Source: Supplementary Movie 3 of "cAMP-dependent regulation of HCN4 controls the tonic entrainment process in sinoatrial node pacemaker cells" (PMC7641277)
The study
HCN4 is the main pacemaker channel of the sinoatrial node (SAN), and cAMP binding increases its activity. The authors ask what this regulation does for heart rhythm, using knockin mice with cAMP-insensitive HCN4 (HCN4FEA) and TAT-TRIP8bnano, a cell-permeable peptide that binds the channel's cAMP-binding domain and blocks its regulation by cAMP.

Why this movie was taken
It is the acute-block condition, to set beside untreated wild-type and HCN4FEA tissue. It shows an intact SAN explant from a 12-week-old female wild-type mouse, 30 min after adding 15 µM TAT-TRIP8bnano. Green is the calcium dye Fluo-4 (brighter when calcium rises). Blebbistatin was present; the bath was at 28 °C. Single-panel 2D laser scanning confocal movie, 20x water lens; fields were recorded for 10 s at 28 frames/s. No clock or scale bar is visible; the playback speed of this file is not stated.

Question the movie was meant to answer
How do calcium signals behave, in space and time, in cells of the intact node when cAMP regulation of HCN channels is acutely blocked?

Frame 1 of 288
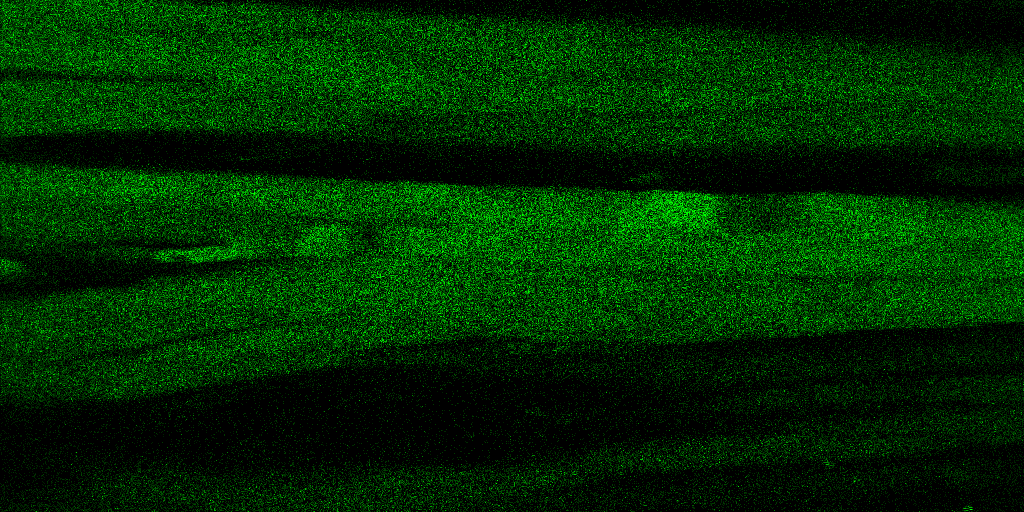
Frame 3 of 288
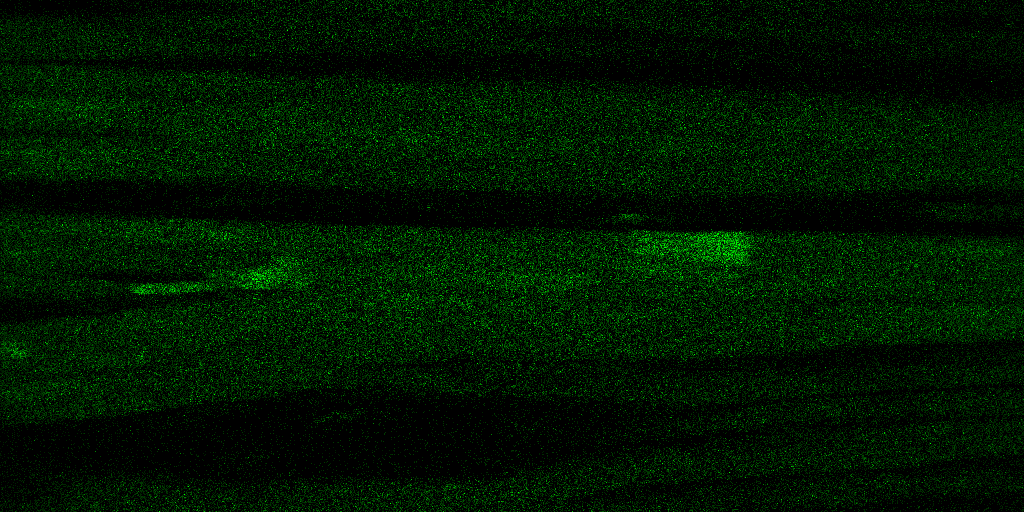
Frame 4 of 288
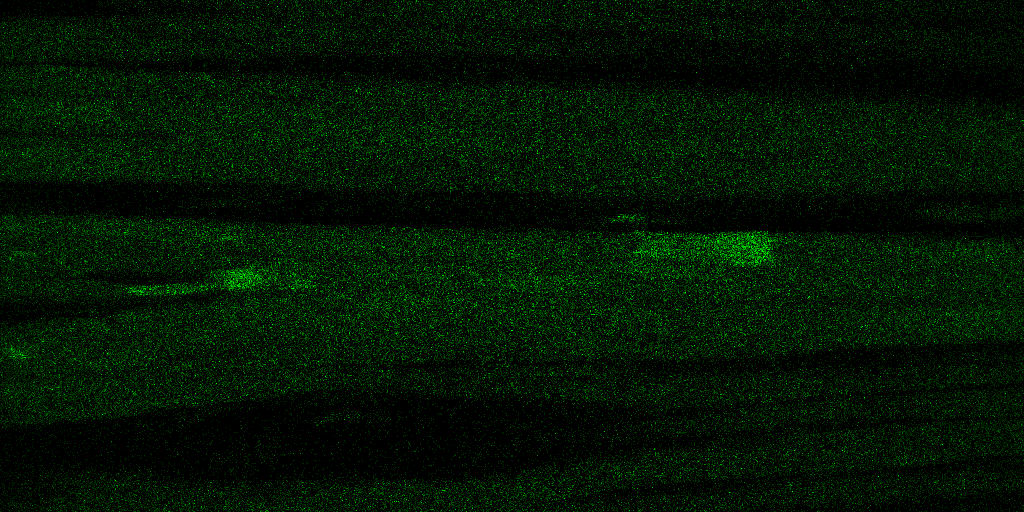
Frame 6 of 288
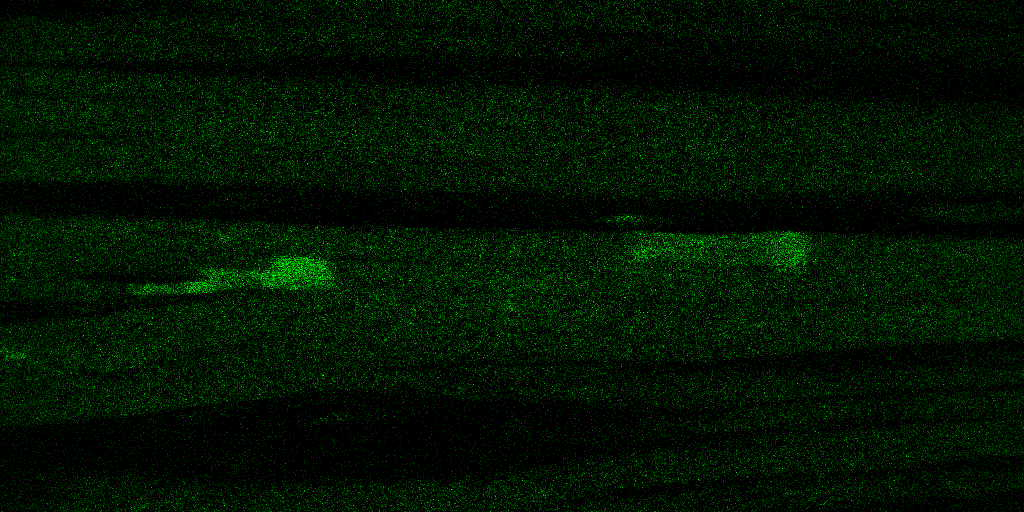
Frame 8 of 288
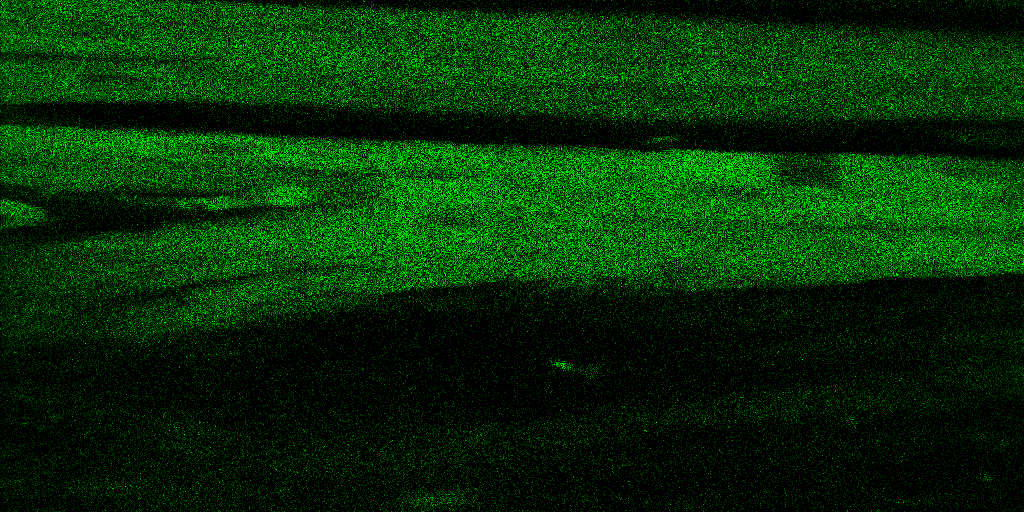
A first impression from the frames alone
A late diastolic calcium wave makes its own stretch of the cell miss the next shared beat. Seen: when a wave runs late in diastole, a sharp-edged dark stretch in the next Fluo-4 transient lies near where the front last was (edge cell: frames 6 to 8, 48 to 52, 55 to 59; tapered cell: 26 to 30, 69 to 72, 77 to 80, 84 to 88). Neighbours are bright at the same moment, and the dark tissue is bright again at other beats. In frame 88 only a small gap remains, just beyond the front, while tissue crossed earlier is bright. Known: ryanodine receptors and stores need time to recover after release. Inference: local calcium release, instead of helping the beat, temporarily removes part of a pacemaker cell from it. Whether the membrane there still fires is unknown.

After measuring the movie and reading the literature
Calcium waves briefly silence parts of pacemaker cells
In two pacemaker cells of one peptide-treated mouse node, stretches crossed by a calcium wave about 70 to 150 ms before a shared beat added little or no calcium rise at that beat, while the rest of the same cell and its neighbours responded.

Untested first: this movie has no store or voltage signal, so why the beat fails locally cannot be shown. The control search also failed to help: dark patches were more numerous in untreated Movie 1 than in HCN4FEA Movie 2, and Movie 1 has no evident waves to test.

What is seen is clear. Two cells in this peptide-treated node carry calcium waves between beats. After correcting for large beat movement, the beat signal at each point depends on how long ago the wave front passed. In the edge cell, brightness is 0.59 of normal three frames (~107 ms) after the front, with no new rise; 0.71 at four frames; about 0.9 at five to six. In the tapered cell it is 0.49, 0.56 and then full. Stretches the wave missed respond normally in the same beats. Comparing the two within each beat, 13 of 15 beats in the edge cell and 19 of 20 in the tapered cell agree; beat 153 in both cells and beat 248 in the edge cell do not. None of 3000 shuffles of the wave maps matched either cell, at three wave thresholds. The recovery limb is thin: two to four beats per cell at each of five and six frames.

One correction: tissue crossed only one or two frames earlier looks bright from leftover wave calcium, yet adds little or no rise. Visible dark patches are the slightly older part.

The likeliest cause is that release channels or stores need time to recover. Two early beats (136, 180), four frames after the previous beat, are weak without a wave, as that predicts; a few other dark bins in no-wave beats remain unexplained.

Repeats are limited: in HCN4FEA Movie 2 one of three inspected waves left a clear gap. Three strip movies lack a beat reference.

The source paper reports the waves. Fig. 6a appears to mark these two cells as subthreshold signals, and the text, about HCN4FEA waves, calls them unrelated to neighbours' beats and the cells nonfiring. In these two cells, calcium joins the shared beat wherever no recent wave has passed. Whether the membrane fires is not shown, and this says nothing about the paper's other cells. Figure 6 and the full Supplementary Information text contain no such analysis.

Release refractoriness is established in ventricular cells (nearest opened: PMC5796647). What is left as new is its position-by-position recovery behind a wave, in two cells of intact node, unless a paper I could not open already shows it (PMC9665107). The idea that gaps restart waves was tested and not supported as a rule.

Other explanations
1. Movement or focus shift. For: up to 80 px movement per beat; residual misregistration. Against: adjacent strip stays bright, darkness follows the wave map (0 of 3000 shuffles in each cell), 0 of 197 unvisited edge-cell bins dark. Likelihood 0.03.
2. Dye or display ceiling. For: explains a small extra rise at 1-2 frames. Against: at 3-4 frames the stretch is far below its neighbours (frame 8: 44 against 105). Likelihood 0.02.
3. Local calcium-channel inactivation or local failure of excitation by the wave. For: no voltage signal; calcium inactivates L-type channels (established knowledge). Against: the other part of the same short cell responds in the same beat. Likelihood 0.08 as main cause.
4. The whole cell is nonfiring and its beat signal is glow from other layers. For: the paper's label for wave-carrying cells. Against: unvisited stretches rise at 0.95 (edge) and 0.93 (tapered) of no-wave beats, and the dark patch inside a bright cell has sharp borders. Out-of-focus light is not measured. Likelihood 0.05.

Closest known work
Nearest opened: PMC5796647 (opened at passages). Rat-type ventricular cells: release sites become refractory after release, recover with store refilling, and can then release late in the same transient; it cites Sobie 2005 on local recovery of release and Brochet 2005 on store refilling. Same: local recovery from prior release sets whether a site can release again. Differs: spark-scale, isolated ventricular cells, prior release is the beat, not a diastolic wave. 
PMC6062622 (opened at passages): rat trabeculae with waves between stimulated releases and a refractory gap after the twitch; passages seen do not measure the wave's effect on the next beat at the same place. 
PMC5612473 (opened at passages): local diastolic releases in isolated guinea-pig SAN cells, timed after the previous transient; the passages seen do not report loss of the next transient at the release site. 
Abstract only: PMC3563653 (RyR2 refractoriness and calcium alternans model), PMC13174630 (heterogeneous, non-firing SAN cells), PMC4290493 (local transients in adjacent cells of intact mouse heart). 
PMC9665107 (heterogeneous calcium signals in pacemaker tissue) could not be opened; it could already contain this. 
Left as new: position-resolved loss and recovery of the beat transient behind a wave, in cells of intact node.

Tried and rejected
Fleck-only registration and the first edge finder failed at many beats; replaced. Plain minimum ratio per beat was misleading because the strip runs beyond the cell. Automatic dark-patch search did not separate WT from HCN4FEA and found more patches in WT. Gap-to-wave rule tested and not significant.

